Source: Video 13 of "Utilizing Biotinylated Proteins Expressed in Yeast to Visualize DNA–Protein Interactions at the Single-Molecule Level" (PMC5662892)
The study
The authors biotinylate Avi-tagged budding yeast proteins in vivo with BirA, purify them, label them with streptavidin-coated quantum dots (Qdot 705) and image them with DNA in flow cells by TIRF microscopy. There are no cells in view.

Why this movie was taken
It appears to be the Qdot channel of the test of the origin recognition complex (ORC) on lambda DNA carrying two inserted yeast origins, ARS1 and ARS609, tethered by the opposite (right) end to the earlier experiments. Grey spots would be ORC-Qdot 705 (405 nm excitation). DNA was stained with SYTOX Orange in a separate channel (532 nm), apparently not shown here. Buffer flows at 100 µl/min, left to right in the paper's setup drawing. Single panel, 21 frames; methods give 100 ms exposure and 100 ms interval, but no clock is printed. Scale bar 10 µm.

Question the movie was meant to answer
Where are the labelled ORC spots in the field, and how do they behave over time under flow?

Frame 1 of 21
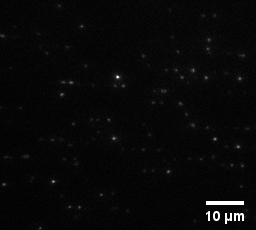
ORC is the six-subunit ATPase that marks yeast replication origins. In cells it binds origin DNA using ATP and then, with Cdc6 and Cdt1, helps load the Mcm2-7 helicase. Here, purified ORC probably carries a quantum dot through its biotinylated Avi tag, and it sits on lambda DNA that is tethered at one end and stretched by flow. The DNA carries ARS1 and ARS609. If ORC recognises these sequences, tethering the opposite end should mirror its positions relative to the tether, whereas binding set by the surface or the flow should not follow that reversal.

At the start, many complexes already appear to be held in place. Several lie in short rows along the flow axis, often 2–3 µm apart. The paper's DNA film of the same field (Video12) shows molecules about 12 µm long beneath these rows, so several ORCs share one extended DNA. Many sit either about a third of the way or just over halfway along their molecule from its upstream end, which hints at preferred sites. A few lone spots have no DNA line beneath them and are probably stuck to glass. Some are drawn out along the flow axis, which may mean DNA moving within the exposure or two close neighbours. The brightest, which also lies on DNA, may carry several dots or be an aggregate, while faint ones may be blinking or farther from the surface. One frame cannot show which end of each DNA is tethered; motion will be the test.

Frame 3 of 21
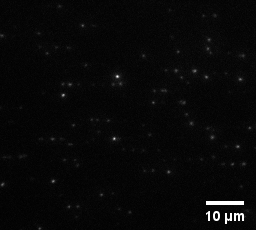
Many ORC complexes stay attached while the DNA beneath them fluctuates. Over a few tenths of a second (by the stated timing) they shift by up to about 1 µm, sideways, upstream or downstream, with no common drift. Below the brightest spot, two complexes move together upstream and sideways; another pair further upstream shifts sideways together. Such coordinated motion fits two ORCs on one flexible molecule, where Brownian bending and changes in extension work against flow. It gives little reason to invoke ORC sliding, though small spacing changes cannot exclude it.

The brightest spot moves only about 0.1 µm here, but it lies just past the middle of a DNA molecule in the paper's DNA film, so it is probably DNA-bound where the molecule is still fairly taut. Several isolated spots with no DNA beneath them hold still and may be on glass. In one three-spot row only the downstream member shifts clearly, by about 0.9 µm, as expected if the tether is upstream, but one row is weak evidence. One elongated spot becomes compact and then streaks again, favouring motion within the exposure. A few faint dots appear or fade, including one that comes up within a row on the upstream side and stays; a dot leaving its dark state, a change in height or binding could each explain it.

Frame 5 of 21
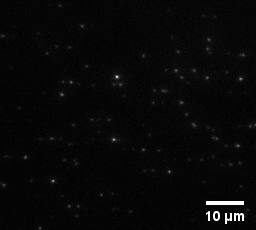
ORC keeps its order along the DNA while the flexible molecule stretches and recoils. In a three-complex row near the downstream edge, the members shift upstream by roughly 0.3, 0.5 and 1 µm, so the displacement grows with distance downstream and the spacing shrinks. That graded recoil fits DNA anchored upstream, where tension falls toward the free end, and it strengthens the earlier one-row hint. Three ORCs sliding independently would be a less simple explanation; the DNA film of this field shows all three lying along the downstream half of one molecule, the last at its end.

Elsewhere, a two-complex row on the upstream side swings sideways together by about 0.5 µm. One compact signal smears and then appears as two close spots, either neighbouring ORCs that separate optically or one dot caught moving during exposure. Two complexes in another row brighten almost in place, probably through quantum-dot blinking or a change in height rather than new binding. The brightest spot still barely moves, as expected for a complex near mid-molecule, where the DNA is tauter than at its free end.

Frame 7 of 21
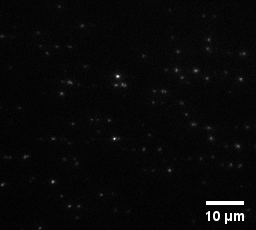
ORC stays in line on DNA that now stretches in some places and recoils in others, so the complexes are following their own molecules rather than a field-wide change in flow. In one three-complex row on the downstream side, the upstream ORC holds still, the middle one shifts about 0.1 µm and the last about 0.4 µm downstream. This is the stretching counterpart of the recoil seen before. In the three-complex row near the downstream edge, only the last member swings sideways, by about 0.6 µm. Both patterns again suggest an upstream tether and a looser free end.

Meanwhile, a close pair draws upstream and merges into one compact signal, probably as slackening DNA brings two ORCs within the resolution limit, or because a single blurred dot has become compact. It need not mean sliding or dissociation. One isolated complex dims in place. A faint spot in line upstream of two others reappears where it had been visible in the first frames, so quantum-dot blinking or a height change explains it better than new binding.

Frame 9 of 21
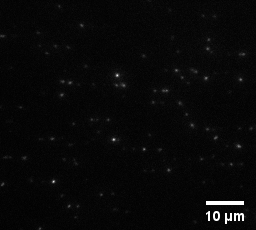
ORC keeps riding on DNA that extends on some molecules while it recoils on others. In the three-complex row on the upstream side, all members shift upstream by roughly 0.2, 0.4 and 0.5 µm. This second graded recoil again fits an upstream tether and a more mobile free end. By contrast, a faint pair near the downstream edge moves about 1 µm downstream together, with its spacing nearly unchanged, so its shared DNA probably extended.

One isolated ORC travels about 1.2 µm downstream and streaks on the way, while a close neighbour shifts slightly upstream. Opposite motions within the same flow point to thermal fluctuations of separate molecules. The swung-out last ORC of another row returns to line, as expected for a mobile DNA end. One compact signal broadens, then resolves into two, probably neighbouring ORCs pulled apart, although motion blur remains possible. The brightest complex drifts about 0.3 µm sideways, slightly weakening the idea that it is fixed to glass.

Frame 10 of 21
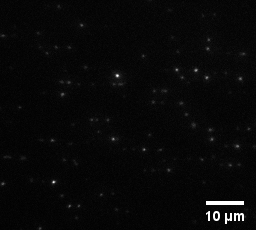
ORC remains on DNA that keeps reversing between stretch and recoil, so most displacements look like elastic excursions rather than travel along the sequence. The three-complex row on the upstream side, which had just recoiled, moves back downstream, its last member most (about 0.3 µm against 0.15 µm). The row near the downstream edge does the opposite, recoiling with its last ORC moving about 0.6 µm and the others 0.2–0.3 µm. Both again fit an upstream tether.

The pair below the brightest spot shifts upstream about 0.7 µm at constant spacing and blurs, probably because its DNA moved during the exposure. A streaked complex farther downstream jumps back about 1 µm while its neighbour moves about 0.7 µm forward, so they are probably on separate molecules.

The signal that had seemed to resolve into two ORCs is compact and brighter again, so one dot blurred by motion is now at least as likely. The brightest complex hardly moves.

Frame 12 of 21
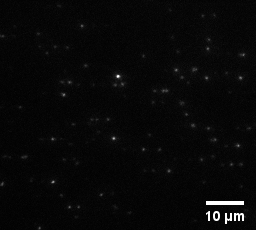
ORC keeps following the elastic reversals of its DNA, and no row changes its order. The three-complex row on the upstream side, which had just stretched, recoils again, by roughly 0.15, 0.2 and 0.5 µm from first to last member. The row near the downstream edge, which had recoiled, extends by about 0.3, 0.3 and 0.5 µm. In the pair below the brightest spot, the downstream ORC moves about 0.5 µm against 0.3 µm for its partner, widening the gap from about 1.7 to 1.9 µm. Such gaps can open because DNA tension changes, so they need not mean sliding.

In one row, two neighbours about 1 µm apart stay resolved over consecutive frames, making two ORCs likely there. Two other signals that were compact now look double-lobed. Each could be one dot that lingered at two positions during the exposure, or two close complexes. A few faint dots fade, but blinking explains that as well as release does.

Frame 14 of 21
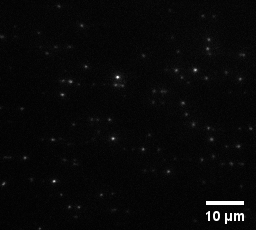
ORC still keeps its order while the DNA stretches, and the loosest parts move most. In the upstream-side three-complex row, the first two members move about 0.2 µm downstream and the last about 0.7 µm, reversing the recent recoil. Another three-complex row near mid-field extends by roughly 0, 0.2 and 0.4 µm, so a third row now fits an upstream tether. The row near the downstream edge barely changes, which again argues against a surge in flow.

Below the brightest spot, the pair closes from about 1.9 to 1.4 µm, then reopens to about 1.7 µm within two frames. A gap that reverses so quickly is more easily explained by DNA bending and recoil than by ORC sliding.

The two signals that had looked double-lobed are now compact, one of them much brighter, so each is more likely one dot blurred by motion. The neighbours about 1 µm apart remain resolved though dimmer, which supports two ORCs there. A faint spot toward the downstream edge comes back where it had been visible in earlier frames, so unblinking explains it better than binding.

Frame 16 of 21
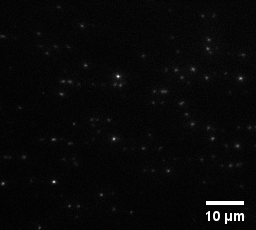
ORC stays bound in its rows while most of the DNA it rides on slackens, and the downstream ends again give the largest recoil. In the upstream-side three-complex row, the first two members hardly move along the flow and the last returns about 0.45 µm upstream, undoing most of its recent stretch; the mid-field row recoils slightly. Near the downstream edge, three ORCs first swing sideways together by roughly 0.4 µm, then the last snaps back almost 1 µm and smears. Joint swinging followed by recoil at the end fits one flexible molecule tethered upstream better than three independent particles.

Not every molecule slackens: in a pair on the side opposite the swinging row, the upstream ORC holds still while its partner moves about 1 µm downstream, so a common drop in flow is unlikely.

The neighbours about 1 µm apart stay resolved and brighten, strengthening the case for two ORCs. A faint spot upstream of another also brightens in place, more likely through unblinking or a height change than new binding.

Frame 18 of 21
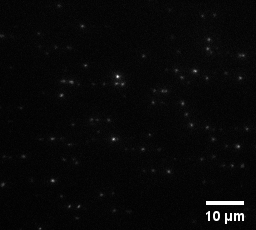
ORC rides its DNA back into extension, mostly undoing the last recoil. In the row near the downstream edge, whose end had just snapped back, the members move downstream by roughly 0.3, 0.4 and 1 µm, with the last blurred partway through. Recoil and stretch graded along the same row fit a DNA spring tethered upstream. In the upstream-side row, the first two barely shift while the last runs about 0.4 µm downstream and then gives part of it back. Other complexes move upstream by 0.4–0.7 µm meanwhile, so the extension is not a surge in flow.

One faint complex behaves differently. In a four-complex row it is the member nearest the upstream end, and it advances about 0.3–0.4 µm downstream while the next ORC stays put, so its gap to that neighbour shrinks. DNA stretch should move the farther neighbour at least as much, so this is better explained by ORC sliding along DNA.

In the row below the brightest spot, a faint new member brightens between two of the complexes while those upstream of it stay constant; it could be an ORC arriving or a dot leaving its dark state. One elongated signal near the downstream edge stays resolved as two spots, about 1 µm apart, making two ORCs likelier than blur.

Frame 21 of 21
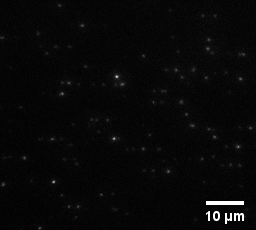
ORC ends the movie mostly held in its rows, as several DNA molecules recoil again. Near the downstream edge, the three complexes return upstream by roughly 0.2, 0.4 and 0.7 µm, undoing most of their last stretch. In the mid-field row the first stays put while the others recoil about 0.2 and 0.3 µm, so both rows still fit an upstream tether. Meanwhile, a complex and its faint upstream partner both move about 0.9 µm downstream, which again argues against a drop in flow.

The faint complex nearest the upstream end of the four-complex row keeps advancing, by about another 0.3 µm. Since the first frame it has covered about 1.1 µm, and its gap to the next ORC has fallen from about 2.8 to 1.7 µm while that ORC barely moved. This is the one clear candidate for sliding. In optical-trap work ORC diffuses rapidly along DNA and origin recognition halts it [PMC7998030]; here flow drag on the dot may also bias the motion.

The new member below the brightest spot is still present, so it is more than a flicker. The mid-field neighbours, about 1 µm apart, brighten together and then dim, perhaps because their DNA changed height or moved less during that exposure. Over the few seconds recorded, most ORC appears stably bound, and no release is certain.

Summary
ORC binds yeast origin DNA using ATP and helps load the Mcm2-7 helicase in cells. Here, purified ORC, inferred to carry a quantum dot, is held on lambda DNA that flow stretches from one tethered end; the paper's DNA film of the same field (Video12) shows molecules about 12 µm long under most spots. If frames are about 0.2 s apart, the movie spans about 4 s; it prints no clock. From the start, many complexes lie in short rows along the flow axis. By frame 5 (about 0.8 s), a row near the downstream edge recoils, its last member moving most. Frames 7–14 (about 1.2–2.6 s) show similar graded stretching and recoil in three rows, with no change of order. That edge row snaps back by frame 16 (3 s), extends by frame 18 (3.4 s) and recoils again at frame 21 (4 s). Other complexes move the opposite way, so a field-wide flow change is unlikely. Thermal fluctuation of DNA tethered upstream explains this best. ORC mostly rides its DNA, with one exception: a faint complex near an upstream end creeps about 1.1 µm downstream, most of it after frame 14, while its neighbour stays put. No release is certain.

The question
The movie answers much of it. ORC spots are scattered across the field, singly and in short rows, often 2–3 µm apart (frame 1). Most keep their place and order. Position spread grows along the DNA, from about 0.03 µm for some complexes in the upstream third to 0.1–0.15 µm near the middle and 0.3–0.4 µm at the free end; spots without DNA, probably on glass, spread only 0.02–0.05 µm. In several molecules the last complex moves frame by frame with the end of the DNA itself. Dimming and brightening look mostly like blinking or height changes. The spots recur at two places: of 16 full-length molecules, 14 carry one about 0.5–0.6 of the way along from the upstream end, and 7 carry one near 0.3. That suggests sequence-set sites, possibly the two origins, but the movie cannot say which is ARS1 or ARS609, or whether their order is mirrored.

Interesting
First, some DNA molecules hold three or more complexes, although each carries only two inserted origins, and the extras include spots at the DNA ends. ORC may also bind AT-rich lambda sequence or DNA ends, or neighbouring molecules may overlap. I am fairly sure of the two recurrent positions, less of the cause of the extras. Origin-free lambda and mutated origins would test it.

Second, the creeping complex sits away from both recurrent positions, which fits reports that ORC diffuses along DNA until an origin halts it [PMC7998030]. I am moderately confident that it slides, because stretch would have moved its neighbours too. A longer movie with the flow reversed would separate free diffusion from drag on the dot.

Third, in the row below the brightest spot a new member brightens between about frames 11 and 18 and stays to the end, near the halfway position of its DNA. Another, in an upstream-side row, is absent in frame 1 but present from frame 2 onward. Either could be ORC arriving, a dot leaving a dark state or, less likely for the first, rising DNA. My confidence in binding is low. Two-colour labelling of ORC and varied ORC concentrations would help.

